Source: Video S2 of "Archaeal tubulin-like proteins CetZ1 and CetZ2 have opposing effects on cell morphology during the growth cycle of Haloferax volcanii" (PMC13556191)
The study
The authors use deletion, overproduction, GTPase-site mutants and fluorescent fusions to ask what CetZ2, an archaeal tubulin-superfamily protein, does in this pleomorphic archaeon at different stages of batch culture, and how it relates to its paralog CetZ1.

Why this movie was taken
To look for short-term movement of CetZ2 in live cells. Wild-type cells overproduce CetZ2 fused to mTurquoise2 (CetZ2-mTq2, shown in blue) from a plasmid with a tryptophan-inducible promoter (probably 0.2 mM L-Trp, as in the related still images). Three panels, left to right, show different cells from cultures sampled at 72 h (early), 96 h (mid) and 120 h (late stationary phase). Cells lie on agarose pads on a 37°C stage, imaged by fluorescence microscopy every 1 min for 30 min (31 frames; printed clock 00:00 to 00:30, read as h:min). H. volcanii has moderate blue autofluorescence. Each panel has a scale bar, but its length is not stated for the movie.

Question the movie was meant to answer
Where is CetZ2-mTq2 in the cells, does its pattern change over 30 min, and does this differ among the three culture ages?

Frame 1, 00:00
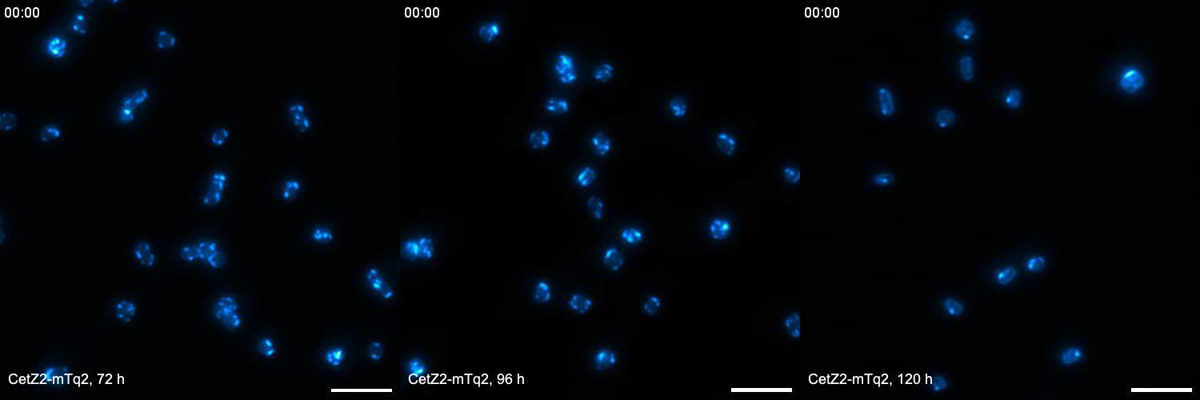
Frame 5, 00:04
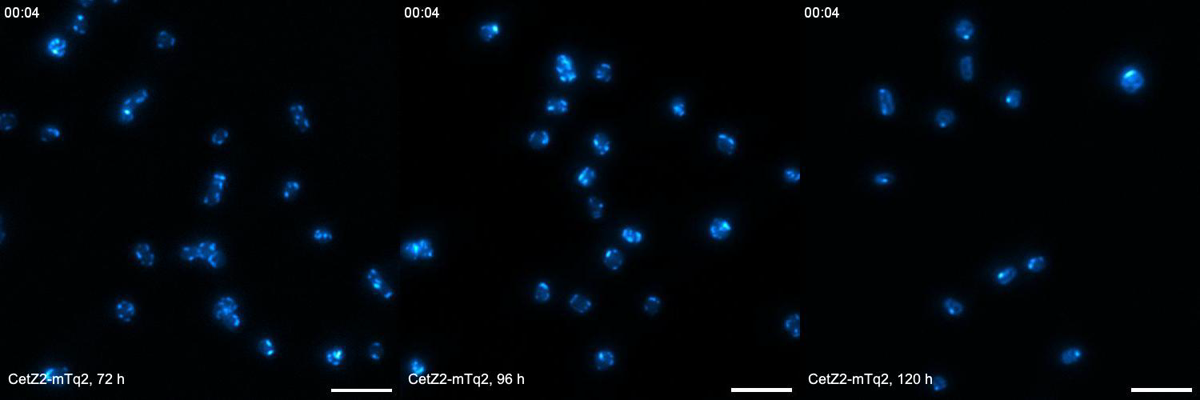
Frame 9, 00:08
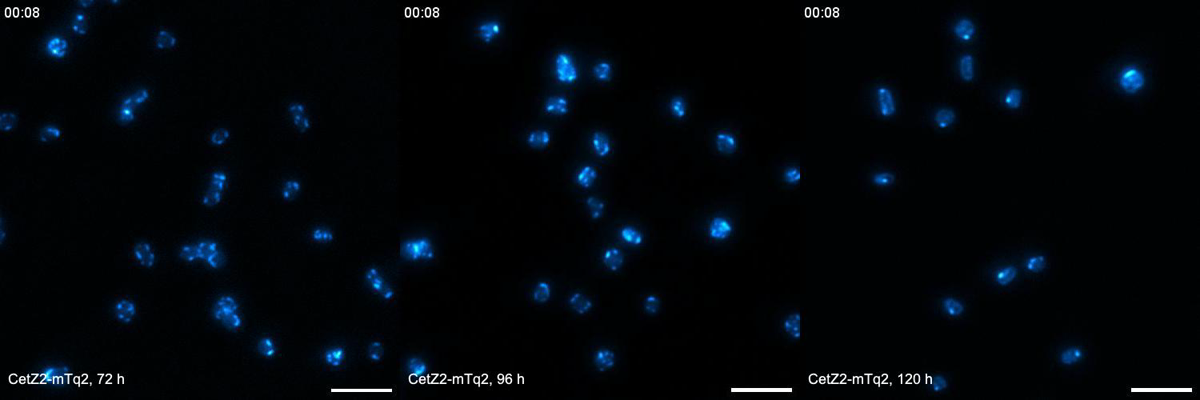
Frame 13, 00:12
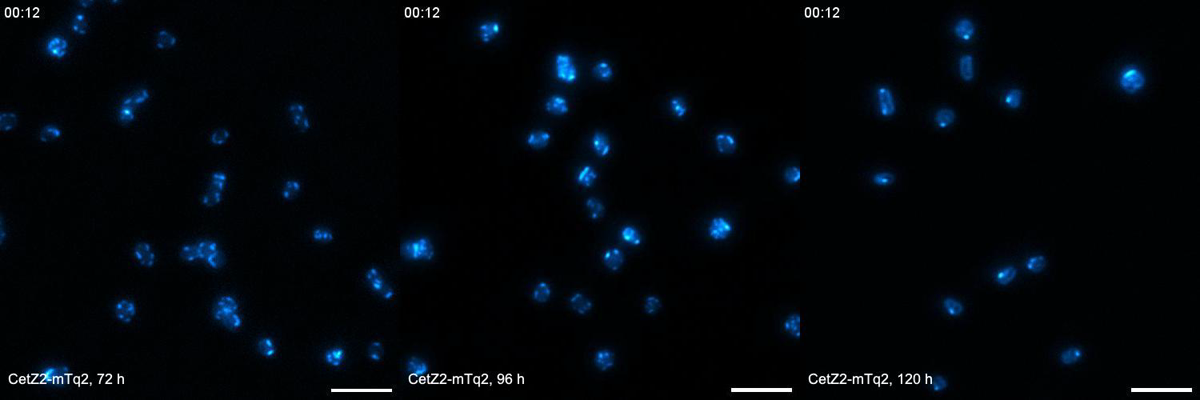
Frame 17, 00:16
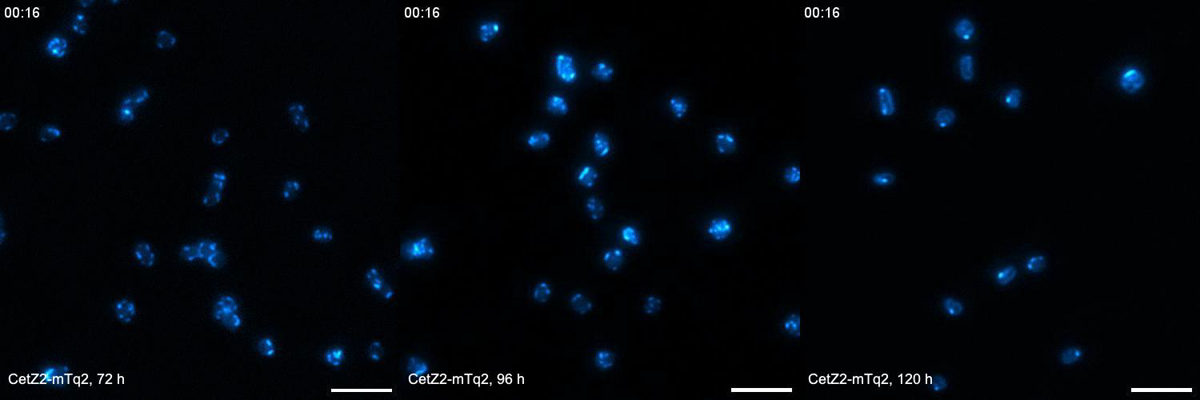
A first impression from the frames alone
CetZ2 assemblies rearrange only at 96 h, between two ages at which they are almost fixed. The frames show foci and short patches keeping their places at 72 h and edge bands and single foci keeping theirs at 120 h, while most 96 h cells end with a different pattern. Mobility therefore does not rise or fall steadily with culture age. Inference: a temporary mid-stationary condition, such as a favourable CetZ1, CetZ2 or GTP level, may license turnover. Aging, dilution of the inducer or progressive aggregation alone would more simply give a one-way trend. Only one field per age is shown.

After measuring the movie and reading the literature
Archaeal tubulin relative moves mainly in mid-stationary phase
In stationary-phase cells of a salt-loving archaeon, patches of the tubulin-like protein CetZ2 rearranged within half an hour in 13 of 17 cells at 96 h of culture but in none of the measured cells at 72 h or 120 h, which the authors already report in their abstract and Results.

The claim that needs most care comes first: only one field per age is shown, and none of the five other movies opened includes 72 h or 120 h. The age contrast therefore cannot be replicated here; it rests on this movie and on the authors' two tracked replicates.

CetZ2 is a tubulin relative that Haloferax volcanii accumulates in stationary phase. The first reader saw its patches hold still at 72 h and 120 h and rearrange at 96 h. That is right. Over 30 min the pattern fell below a self-correlation of 0.6 in 13 of 17 objects at 96 h, 0 of 17 at 72 h and 0 of 10 at 120 h. At 96 h the end pattern matches its own start no better than it matches another cell. Loss is gradual: 0.96 at 1 min, 0.80 at 5, 0.49 at 15, 0.27 at 30.

Noise, fading, focus and in-plane turning do not explain this. Some measurements soften it. Four of 17 cells at 96 h keep more of their pattern; allowing larger shifts leaves 10 of 17 below 0.6; 96 h cells often brighten; and their outlines change more. Out-of-plane rolling is untested in this panel.

Other 96 h fields show that the measure detects both motion and stillness. Wild-type cells lose their pattern in 28 of 31 cases, and in 7 of 12 with extra CetZ1. Without CetZ1 it is 0 of 9; with the GTPase-site mutant CetZ2, 0 of 9 and 0 of 11; with mutant CetZ1, 0 of 11. Motion at 96 h thus depends on CetZ1 and on the GTPase sites.

The proposed temporary permissive condition is only partly supported. CetZ2 amount alone is a poor trigger, since it rises or stays high to 120 h, while CetZ1 declines. But two opposing trends could make a peak without any special factor. Nucleotide levels were not measured here, and the mutants were not filmed at the other ages in the movies available.

None of this is new. The abstract states that assemblies were most dynamic in mid-stationary phase. The Results describe 72 h and 120 h as relatively static, cite this movie, plot speeds at the three ages and infer regulation by other factors at this stage. Main figures could be read only through their legends; all supplementary figures S1-S8 were viewed. The nearest other paper opened, on volactin, concerns a different protein. What I add is an independent count, not new biology.

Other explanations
(1) Noise, bleaching, focus, drift or in-plane rotation: against; for, brightness is not matched among panels; 0.03.
(2) Cells roll out of plane or slide only in wild-type 96 h samples: not tested in S2; for, larger outline change and some recovery with wider shifts; against, at 96 h 0 of 9 delta-cetZ1 and 0 of 20 E212A cells lose their pattern; 0.05.
(3) Chance of field or culture, for example an inactive 72 h sample: cannot be tested here; against, the authors' two replicates; 0.1.
(4) Overproduction artefact: against, authors report similar dynamics without added Trp (Fig. S4F) and movement with native-level fusions (Fig. S5B); those tests cover 96 h only, and my S4 measure is noise-limited (median 0.56 and 0.43 at 30 min, no static control); 0.1.
(5) Two opposing one-way trends, CetZ2 rising while CetZ1 or energy falls, make a peak without a dedicated factor: compatible with Figs S1 and S5C; not separable; 0.45.

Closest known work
PMC13556191 (opened; source paper): same finding, movie and inference. Left as new: only my pattern-correlation curves and counts, not biology. PMC10869688 (passages opened): nearest other work; volactin, an H. volcanii actin, forms dynamic filaments; different protein, no CetZ2 and no comparison of stationary-phase ages in the passages read. PMC11621097 (passages opened): MinD proteins control CetZ1 position; different protein and question. PMC9856176 (passages opened): CetZ families, CetZ2 linked to CetZ1 across species; no age-dependent dynamics in the passages read. PMC10606840 and PMC5979038: listed in searches, not opened.

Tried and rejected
Raw frame difference: rises in all panels, not used. Rotation matching: self equals the other-cell floor. Outline change as driver: no cell-by-cell link. Wider shift search: weakens the 96 h effect but does not remove it. Brightening as driver: does not predict pattern loss. S4 as a native-level measure: too dim, three frames. S8 CetZ1-mTq2 panels: low correlation but noisy at the end, not read as motion. Searches found no independent report of CetZ2 mobility by culture age.

